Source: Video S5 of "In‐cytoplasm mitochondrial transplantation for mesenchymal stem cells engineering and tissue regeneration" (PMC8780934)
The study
The authors isolate mitochondria from human adipose-derived mesenchymal stem cells (ADSCs) of a 40-year-old donor, add them to cultured ADSCs from a 74-year-old donor (Y74-ADSCs), and test how the recipient cells behave in culture. Related rat cells are tested in skin wounds.

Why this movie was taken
It is part of the in vitro wound (scratch) assays under serum starvation. Left panel: untreated Y74-ADSCs. Right panel: Y74-ADSCs that received donor mitochondria (Mito-Y74-ADSCs). Both are phase-contrast time-lapse views (10x objective, 37°C, serum-free DMEM) of a cell layer with a cell-free area; there is no fluorescent marker. Filming covered 3 days; the frame interval is not stated, and no clock or scale bar is visible. The text and cartoons below the panels (red arrows, direction; black dots, migrating cells; beige, nonhealed area) are the authors' added summary, not image data. The mitochondrial dose for this movie is not stated.

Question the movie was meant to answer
How do cells with and without added mitochondria move relative to the cell-free area over 3 days, and do the two differ?

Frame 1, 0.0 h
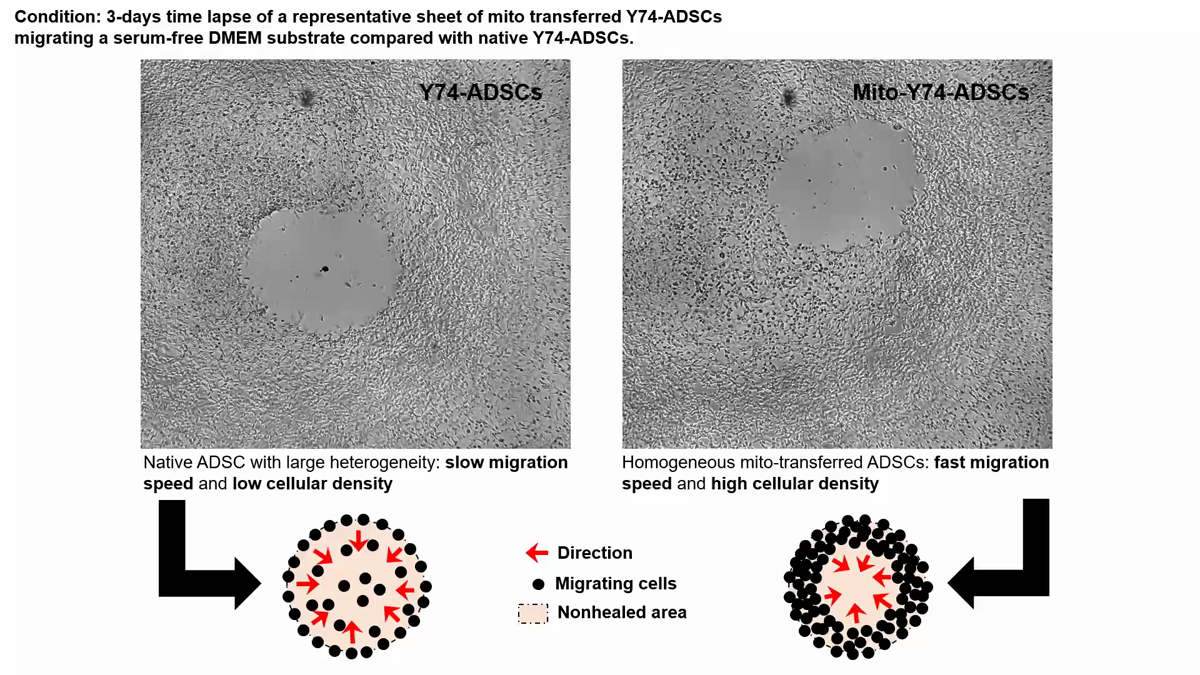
Two sheets of human adipose-derived stromal cells from a 74-year-old donor each border a roughly round patch of bare substrate, one sheet untreated and the other given mitochondria from a younger donor. Such mesenchymal cells normally crawl into free space: at an edge, loss of contact on one side lets a cell polarise, push out actin-driven lamellipodia, grip the substrate through integrins and pull its rear forward by myosin contraction. This costs ATP, and aged cells often have weaker mitochondria, so added organelles might speed migration, through energy supply or through altered redox signalling. Without serum, proliferation should contribute less to closure, though it is not excluded, and survival is also tested.

Neither sheet has visibly begun to close its gap. Both margins are sharp, with no spread cells across the opening; the few small, compact bodies inside are probably loose cells or debris rather than migrants. The openings are of similar size, a fair start for comparison. Both sheets are uneven, however: in the treated one, cells beside and below the gap look compact and separate, while those on the opposite side form a tightly textured layer. Local density could therefore influence closure independently of mitochondria. The printed "fast" and "slow" verdicts remain untested here.

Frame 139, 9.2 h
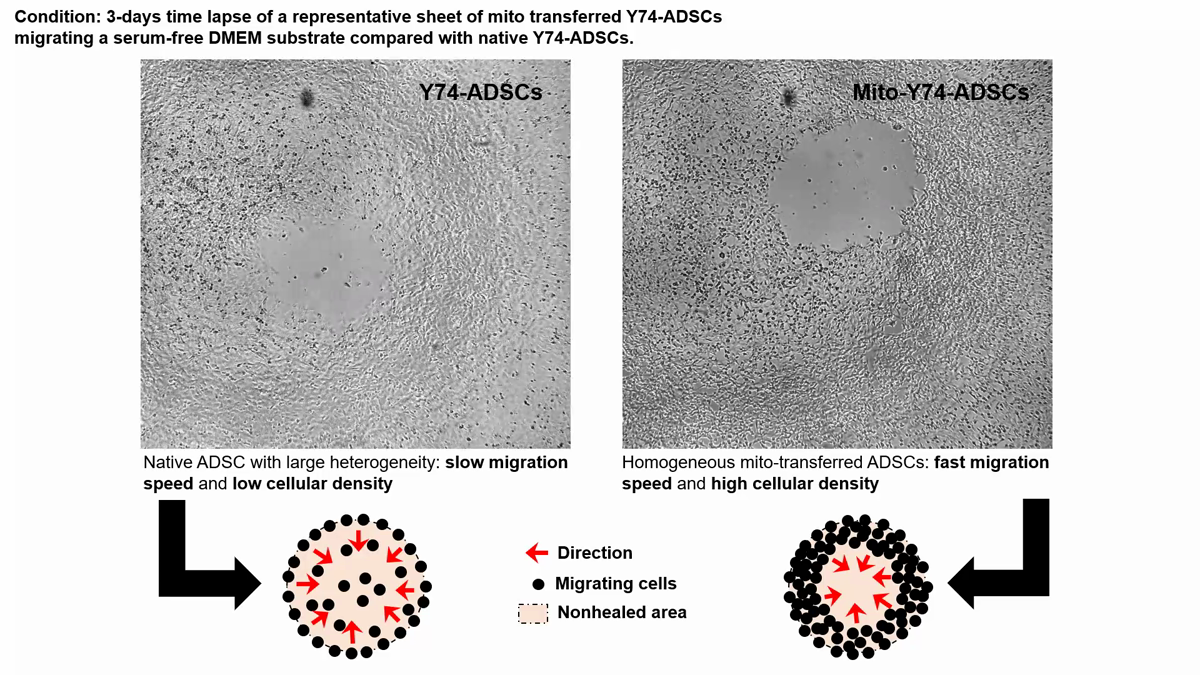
The untreated aged cells have started to advance into the bare patch. Their once sharp margin has become ragged and indistinct, and the opening is modestly narrower. Cells beside the upper edge now look more elongated and stream toward it, as expected if edge cells have polarised and are pulling themselves inward, with followers reorienting behind them. The advance is gradual and comes from the rim; the small bodies inside stay compact, which supports their being loose cells or debris. Dark, compact cells became conspicuous in the upper-left sheet within the first 1.5 h and persist. They may be rounding under serum withdrawal or be poorly spread, but overall contrast shifted at the same step, so this is not evidence of death.

The mitochondria-treated sheet shows no detectable change, even in individual cells. Living cells would normally shift over nine hours, so this panel is probably a held image, and its unchanged gap cannot yet be read as slower migration.

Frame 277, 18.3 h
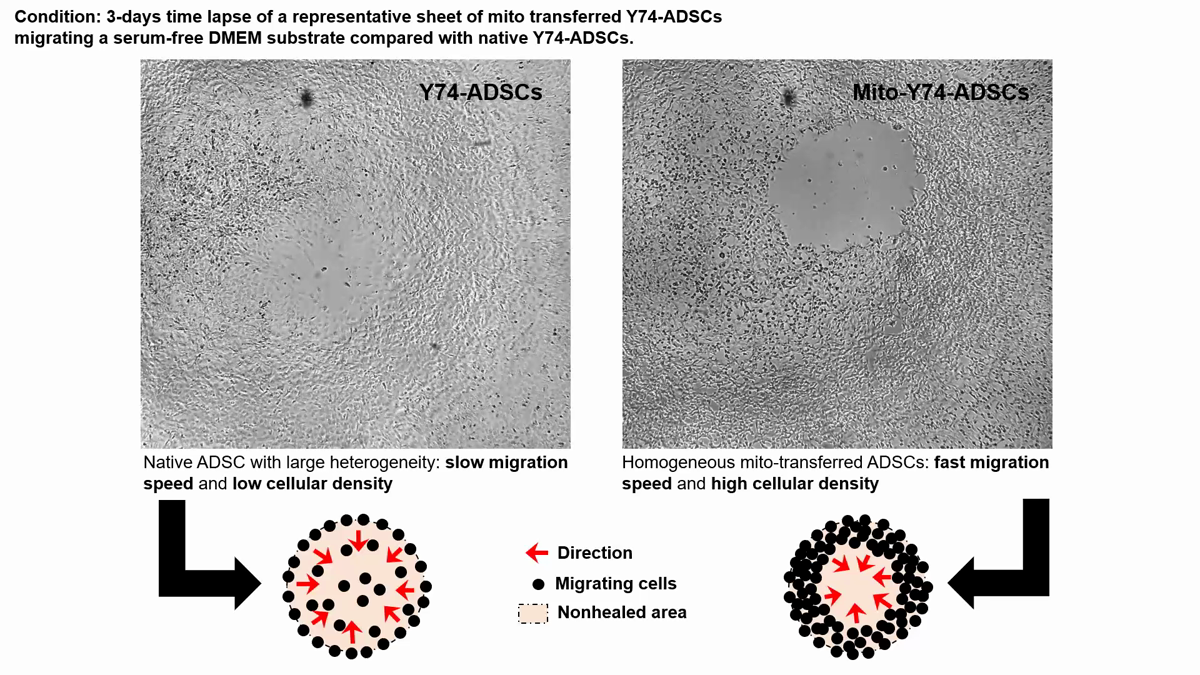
The untreated aged cells keep crawling into the gap, now more as loosely spaced individuals than as a closed front. The smooth substrate has shrunk from about 70% of its starting area to a little under half, and along its upper and left sides a thin scatter of cells, some short and elongated, grades into the sheet with no clear margin. This fits mesenchymal migration, in which weakly coupled cells polarise and advance separately, leaving newly covered ground sparse. The advance is gradual, and a few compact bodies near the centre barely move, so they still look like passive loose cells or debris.

Among the dark, compact cells left of the gap, the darkest have become fewer and flatter, textured cells show between them, with streaks pointing toward the opening. The total number of compact bodies hardly falls, however, so some may have respread a little while most persist; there is no sign of widespread loss.

The mitochondria-treated panel remains unchanged down to individual cells, strengthening the held-image reading; no rate comparison is possible yet.

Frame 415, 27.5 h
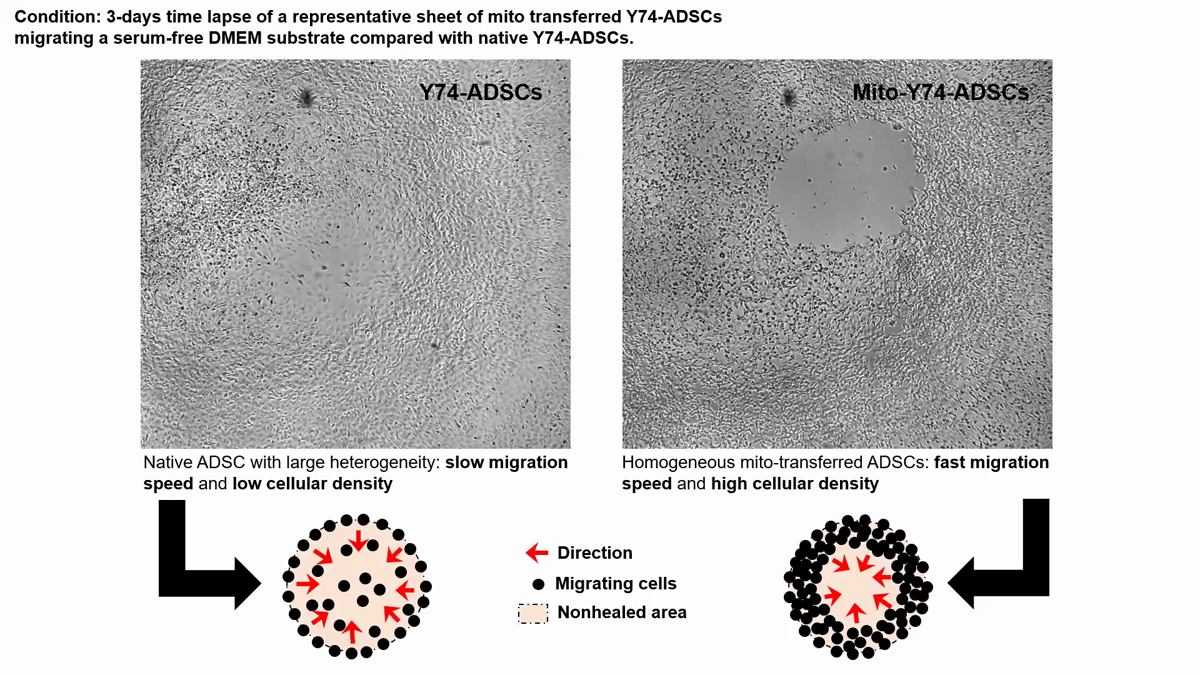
The untreated aged cells are still filling the gap, at nearly the same pace as before but sparsely. The smooth patch has roughly halved again, to about a quarter of its starting area, and more small cells now lie scattered inside it, especially toward its upper and left sides, while the denser textured layer to the right and below keeps a more recognisable edge. This pattern suggests individual cells leaving the sheet faster than followers fill in behind them. With no serum, few divisions would be expected to thicken the new cover, though none can be scored at this magnification. A few central bodies stay almost in place, but others have appeared around them, so not all bodies in the gap can be dismissed as debris; some are probably migrants.

The dark, compact population beside the gap persists in diagonal streaks and is slightly more numerous, so there is no continuing respreading; local crowding or varying contrast could contribute.

The mitochondria-treated panel is still unchanged, so it offers no migration rate to compare.

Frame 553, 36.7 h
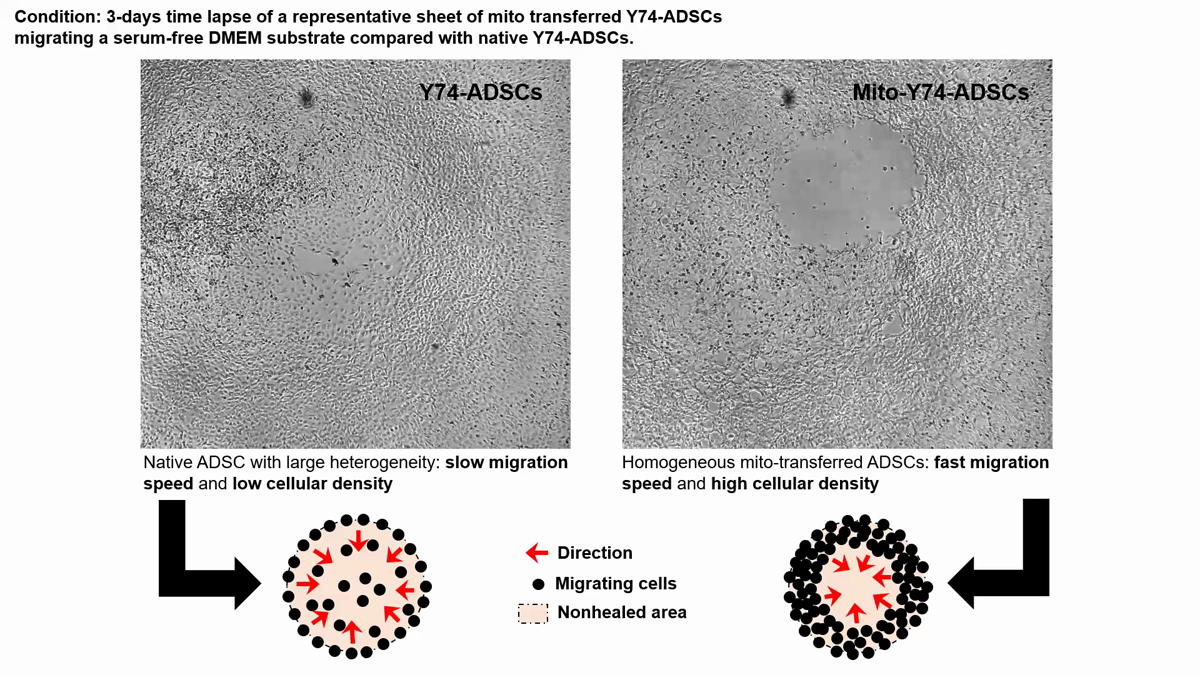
The untreated aged cells have covered nearly all of the former opening, but only thinly. Scattered short cells cut the smooth area from about a quarter of its starting size to about 4% by 32 h, after which filling almost stops; the cells also gain contrast then, so part of that late surge may be apparent. At about 35.1 h the last bare strip briefly reverses. A thin cell spanning it lets go within one step, the material springs back against the upper rim beside a dark clump, and over the next hour the strip widens into a sharper, lens-shaped clearing lined by elongated cells. So sudden a recoil, confined to the strip while the rest of the sheet does not jump, suggests that the spanning cell was under contractile tension and lost an adhesion. In colliding cells, such recoil follows tension built across contacts (PMC4509518); tension itself is not reported here. The dark, compact cells in the upper-left sheet remain about as numerous.

The mitochondria-treated panel starts to change only at about 36 h, as the untreated one stops: cell texture shifts throughout, while the gap stays about the same size. This supports a held image whose playback follows the untreated sequence. If so, the labelled hours are not shared culture times, and rates must be compared from each panel's own start.

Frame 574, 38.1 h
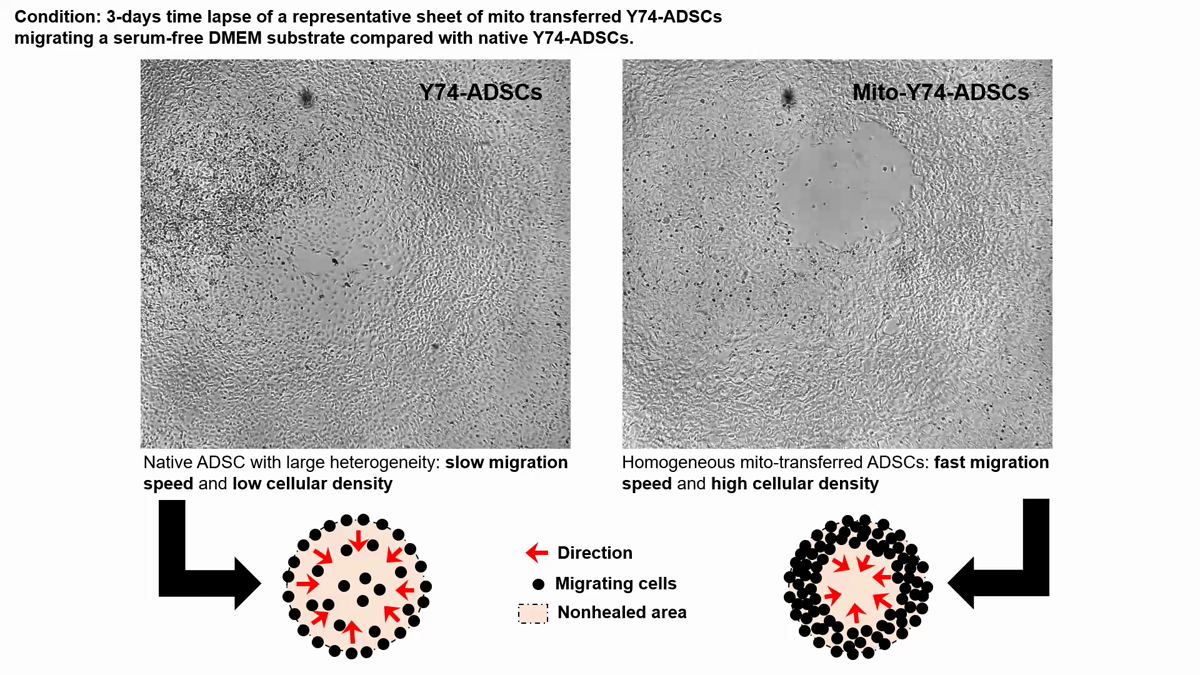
The mitochondria-treated cells are now moving, and their first response is mainly within the sheet. Dark, compact cells beside and below the gap drop to roughly half and give way to flatter, finely textured cover. Many are probably spreading and gripping the substrate through integrin adhesions, which would prepare them to crawl. The whole panel brightens at the same time, and detachment of loosely held cells or a drift in focus could also thin the dark population, so this is not proof of better survival. The untreated sheet brightened by a similar amount over its own first hours, yet its dark cells then became more conspicuous.

The gap narrows only slightly, from most sides, a little more at the top and left than below. Its rim stays continuous, with no obvious scatter of cells ahead of it, suggesting that neighbours are advancing together so far. The bodies inside hardly move and are probably passive.

The untreated panel is now unchanged down to individual cells, supporting sequential playback, with its last image held. Its thin cover is therefore an endpoint, while the treated sheet is just starting, so their present gap sizes cannot be compared.

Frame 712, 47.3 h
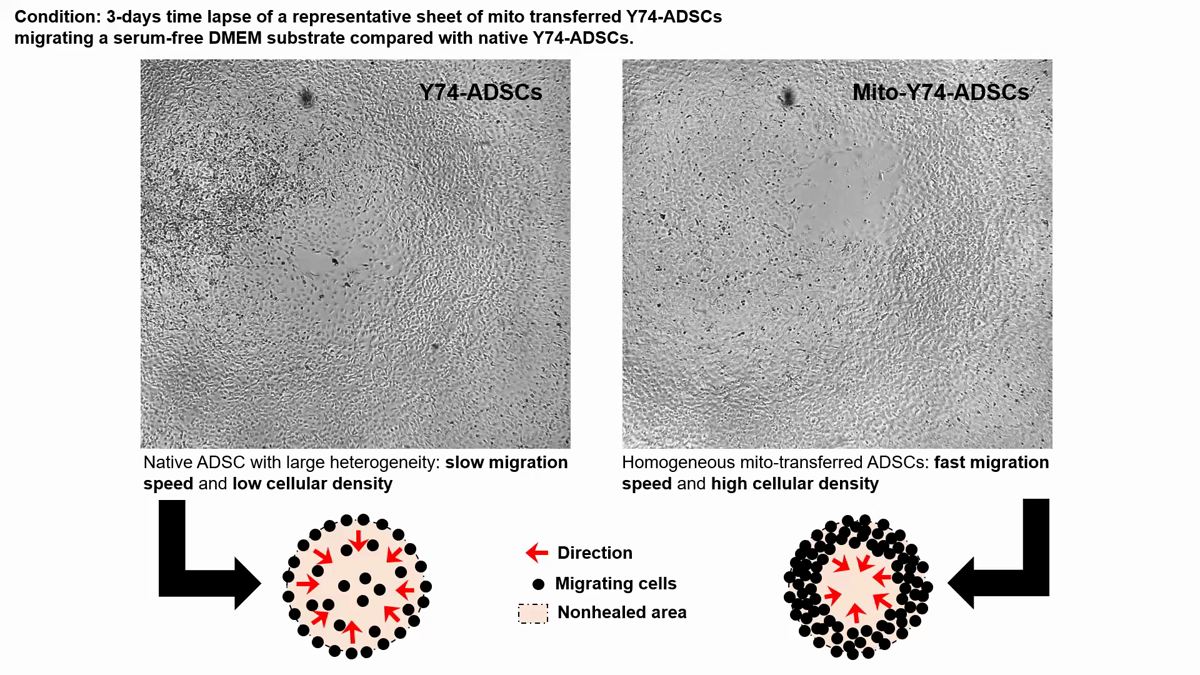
The mitochondria-treated cells are now closing their gap from the rim. The smooth area falls to a little under half of its starting size, narrowing gradually from most sides, most clearly at the top and least below, and the once sharp, scalloped border has softened and partly blended into the surrounding layer. Edge cells are probably extending thin lamellipodia and spreading onto the substrate, with followers close behind. A few elongated cells lie just inside the upper and right margins, and small cells begin to separate along the left, but most of the cover stays joined to the sheet. Several central bodies still hold their positions, so they are not driving closure. A much smaller bare pocket within the sheet below the gap also shrinks and is filled by about 41 h, showing that the cells there cover free substrate too.

The dark, compact cells left of and below the gap become somewhat more conspicuous until about 40 h and then fewer again, ending near their earlier number.

The untreated panel remains held. Measured from its own start, the treated sheet is ahead: about 11 h of playback leaves a little under half of the gap bare, whereas the untreated cells had about 60% bare at that point. Local density differs and equal playback intervals are unconfirmed, so a mitochondrial benefit is not established.

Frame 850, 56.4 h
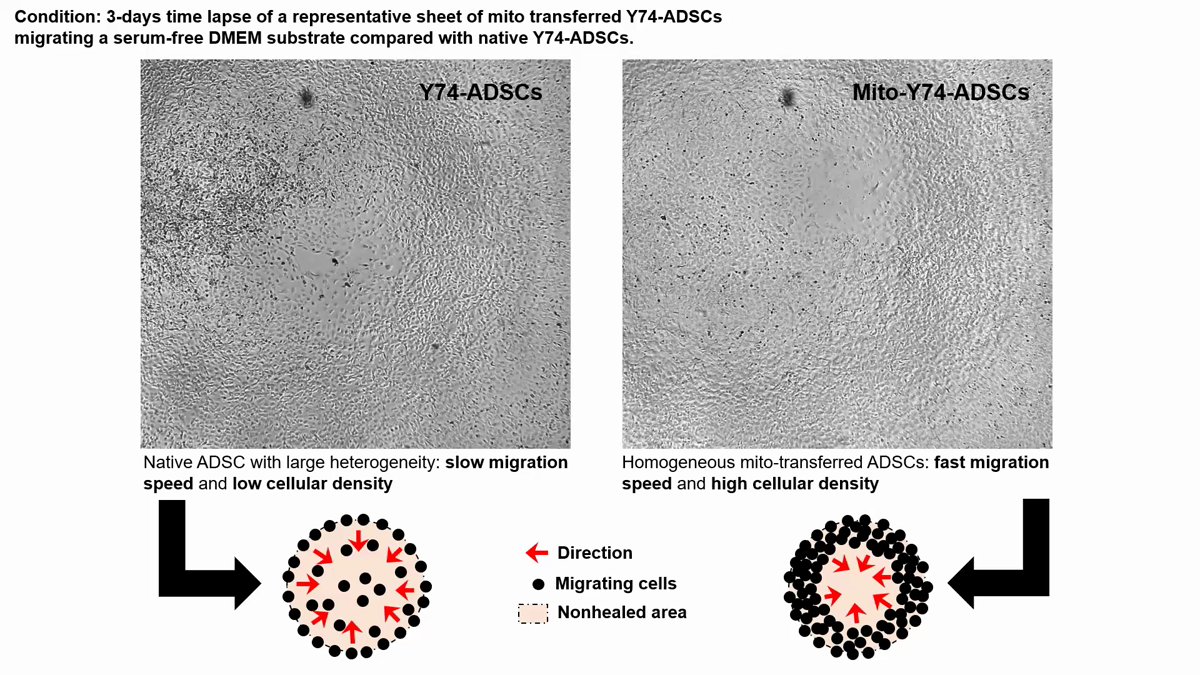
The mitochondria-treated cells keep closing their gap, now partly as individuals breaking from the rim. The smooth patch falls from just under half to about a quarter of its starting area, with the right and upper parts covered fastest and the lower part slowest. Along the left and lower margins, the border has loosened into a band of small, separated cells. At the upper right, several elongated cells lie inside the opening, many angled toward its centre, and become more conspicuous late in the interval. They have probably polarised, with protrusion at the front and myosin-driven retraction behind. The advance is gradual, and several central bodies still barely move.

The treated cells therefore also scatter at the edge, although dense cover lies close behind on the right. Dark, compact cells beside and below the gap are modestly fewer, but many persist; spreading, detachment or a contrast change could explain this.

The untreated panel remains held. At the same playback time from its own start, about 20 h, it had more than a third of its gap still bare. The treated gap reached half coverage after about 10 h of playback and the untreated gap after about 15 h, so the treated cells did close faster over this first part. Unequal starting density or different playback intervals could produce that lead as well as mitochondria.

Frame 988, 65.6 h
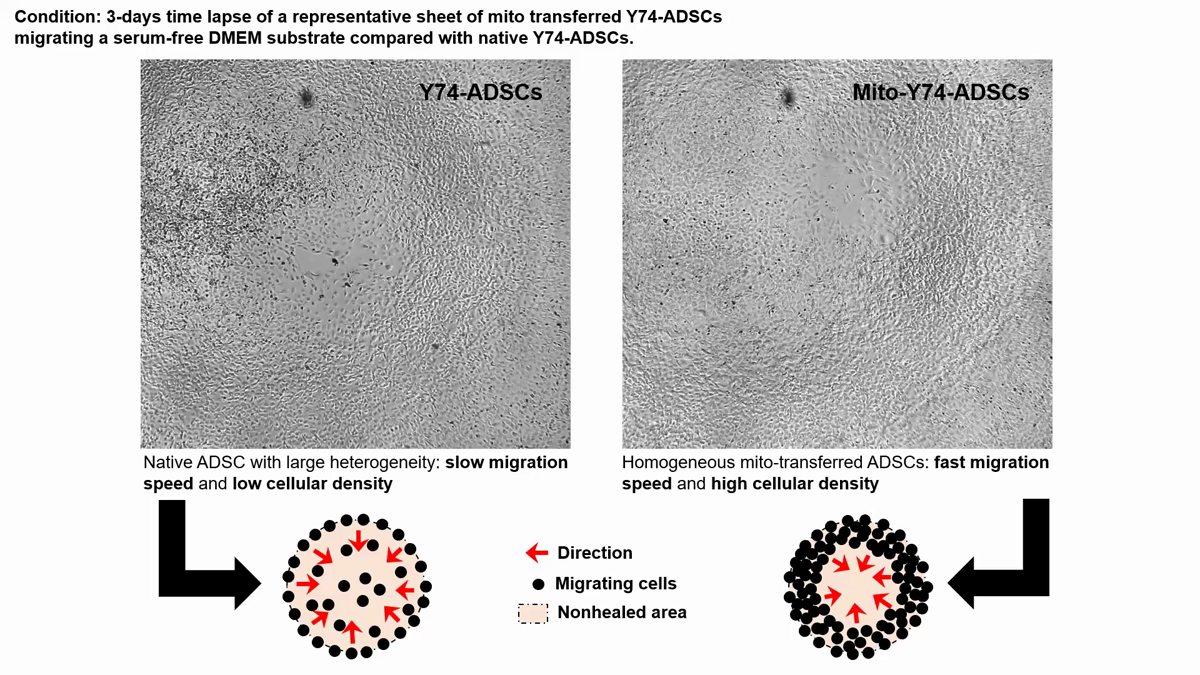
The mitochondria-treated cells are now filling the gap mainly by scattering into it, rather than by advancing as a closed rim. More small, separate and elongated cells lie across its upper, right and lower parts, so the smooth core shrinks from about a quarter to roughly an eighth of its starting area while the edge of the dense layer on the right hardly moves inward. Almost all of the right side now carries sparse cover, and the remaining smooth core lies at or just left of the middle, extending downward. Pioneers probably polarise and crawl off the edge faster than followers fill in behind them, leaving thin cover much like that in the untreated gap. Several central bodies still barely shift.

Left of and below the gap, dark, compact cells stay about as numerous, so spreading there has largely levelled off. The dense layer beside the gap darkens at the end, but shading there has moved about between time points, so it need not mean crowding.

The untreated panel remains held. At the same playback time from its own start, about 30 h, it had a similarly small bare area, so the early lead of the treated cells has gone. The treated cover is sparse, without the dense infilling of the authors' cartoon.

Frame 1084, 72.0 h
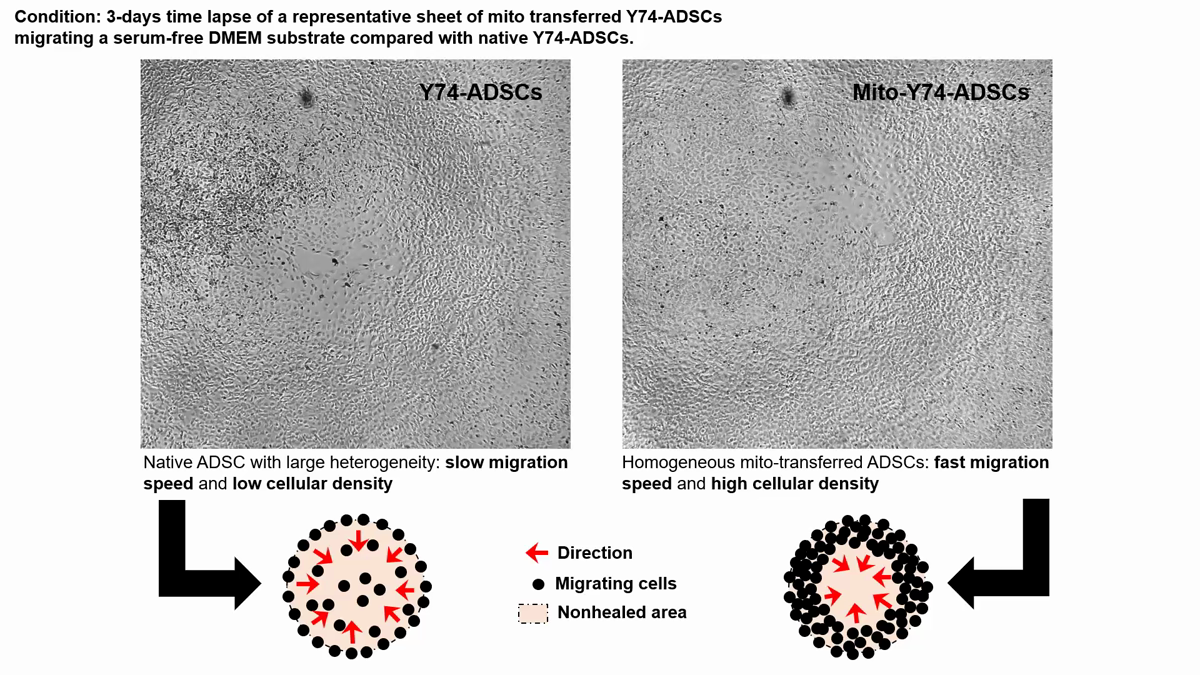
The mitochondria-treated cells keep scattering into the gap until the movie ends, but do not quite close it. Separate cells from all sides now occupy nearly all of it, and only about 3% of the original smooth area is left, as small patches between them near the middle and just below it. Elongated cells from the upper right and right have covered that side, even though the edge of the dense layer behind them has not moved in. The close-packed neighbours therefore seem to release individuals rather than advance as a sheet. In fibroblasts, movement slows as contacts with neighbours increase (PMC4509518), which may be why the packed layer itself stays put.

The dark shading beside the gap fades over about an hour around 68 to 69 h, while the number of dark, compact cells to the left hardly changes. This suggests a shift in focus or illumination rather than a cellular response.

The untreated panel stays held. At their endpoints, both populations leave similarly small bare remnants within sparse cover, about 3% of the starting area for treated cells and 4% for untreated ones. The treated cells led over the first half of their playback, but not at the end. With one field each and different starting density, this movie alone does not show that added mitochondria speed migration.

